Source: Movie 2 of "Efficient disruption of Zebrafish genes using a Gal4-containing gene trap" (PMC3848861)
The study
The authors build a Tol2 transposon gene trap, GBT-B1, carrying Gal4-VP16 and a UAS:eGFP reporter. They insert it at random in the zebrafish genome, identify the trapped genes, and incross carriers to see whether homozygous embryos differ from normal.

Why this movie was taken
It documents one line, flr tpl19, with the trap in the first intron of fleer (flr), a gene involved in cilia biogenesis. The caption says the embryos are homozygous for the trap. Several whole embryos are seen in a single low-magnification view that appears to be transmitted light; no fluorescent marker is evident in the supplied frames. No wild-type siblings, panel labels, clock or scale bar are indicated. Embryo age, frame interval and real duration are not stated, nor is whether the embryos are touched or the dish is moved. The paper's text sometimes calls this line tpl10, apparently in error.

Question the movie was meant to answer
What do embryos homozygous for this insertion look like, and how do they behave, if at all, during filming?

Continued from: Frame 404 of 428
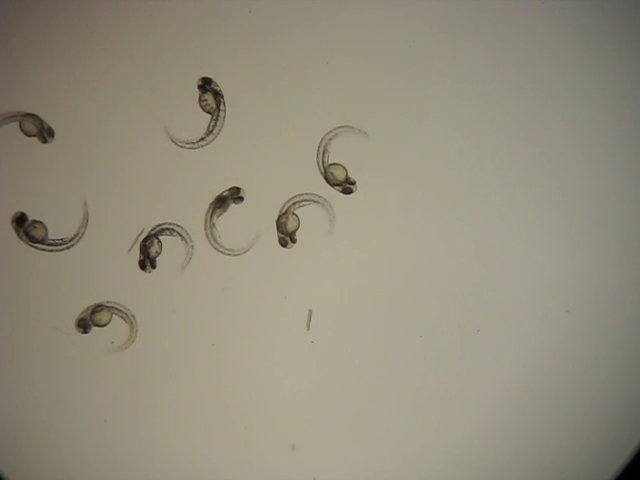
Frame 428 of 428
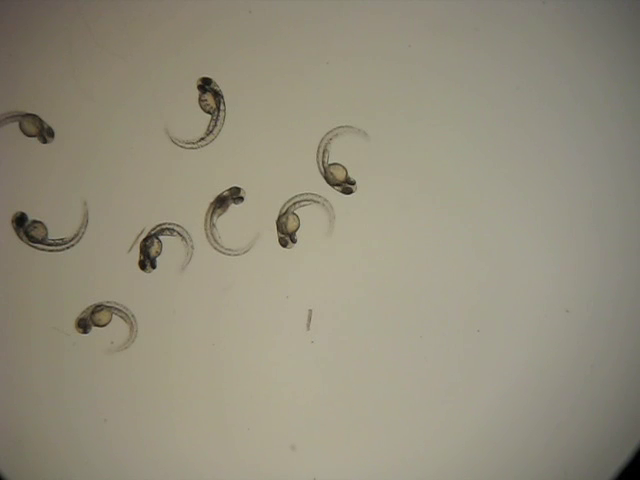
The mutants end the movie at rest, with no visible swimming and every assessable ventral curl unchanged, so this interval adds no new response.

Across the movie, the curl persists in every assessable animal through rest, and in the one tested animal through pushing and swimming too. That embryo answered its first and last contacts with a fast ring-like bend and sustained circling, always toward its belly, but let several contacts between them push it without visible escape. The most economical reading is that this homozygote keeps working touch, motor and muscle pathways but carries a bent axis that probably turns thrust into rotation. The other seven were never clearly touched.

Disrupted Fleer, leading to faulty motile cilia and weak cerebrospinal fluid signalling to the Reissner fiber system, would explain the bend and fits earlier flr mutants, which have very short cilia (PMC9319246). That chain is inferred: neither cilia nor fluid flow is resolved here. Without wild-type siblings filmed alongside, a raised touch threshold, an ear-based balance defect and steady muscle tone all remain open.

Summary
These hatched flr tpl19 homozygotes hold a ventrally curled axis that probably turns thrust from working muscle into rotation. In other zebrafish work, motile cilia are needed to assemble the Reissner fiber and straighten the trunk (PMC6089837). Fleer loss probably breaks that chain, which is not resolved here.

All eight embryos rest curled at frame 1. Only one is tested. Touch folds it into a tight ring within a frame (54), and it then circles about six times toward its belly, slowing and stopping by about frame 131. The dish is nudged from 148, displacing every embryo without making any swim. Pushes to the tested embryo's head (153–166) and contacts along its back (185–214) turn it passively, without visible escape. Another contact at about 228 produces the same ring-like bend and about five more turns in the same direction. It lies still from about 288 to 428.

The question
Partly answered. The movie is clear on form: every embryo whose trunk can be assessed has a ventral C-curve, with head, pigmented eyes, yolk and full-length tail formed. The curve persists from frame 1 to frame 428, and in the tested embryo through handling (153, 185, 214).

For behaviour, the embryos lie still when left alone, and one touched embryo circles nearly on the spot instead of escaping (55–131, 228–288). Its touch, motor and muscle pathways can therefore work. Seven embryos were not clearly tested, no wild-type siblings are shown, and the frame interval is unknown. Reduced responsiveness, ciliary defects and causation by the insertion are therefore not established here.

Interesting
1. The same embryo swam after the first and last contacts but not visibly after several between them. This could reflect contact strength or site, fatigue, or habituation. Confidence is high in the pattern and low in the cause. Calibrated touches at fixed intervals, filmed at high speed beside siblings, would test it.

2. During swimming the curl alternately tightens and opens beyond its resting form, and after each bout it returns to nearly the same head-to-tail gap, suggesting a flexible axis with a curved resting shape. Confidence is moderate, since tilt can change the outline. Blocking muscle with tricaine or a paralytic should leave the curl if it is structural; Reissner fiber staining would test the proposed cause.

3. In both bouts the embryo turns only toward its belly, slowing as the bout runs down, and rocks about its long axis without rolling over. Sideways tail beats on a bent body could explain this, but abnormal ear cilia could contribute. Confidence is high in the direction and low in the cause. Examining otoliths and comparing equally curled mutants with normal ear cilia, such as those lacking the Reissner fiber, would help separate them.

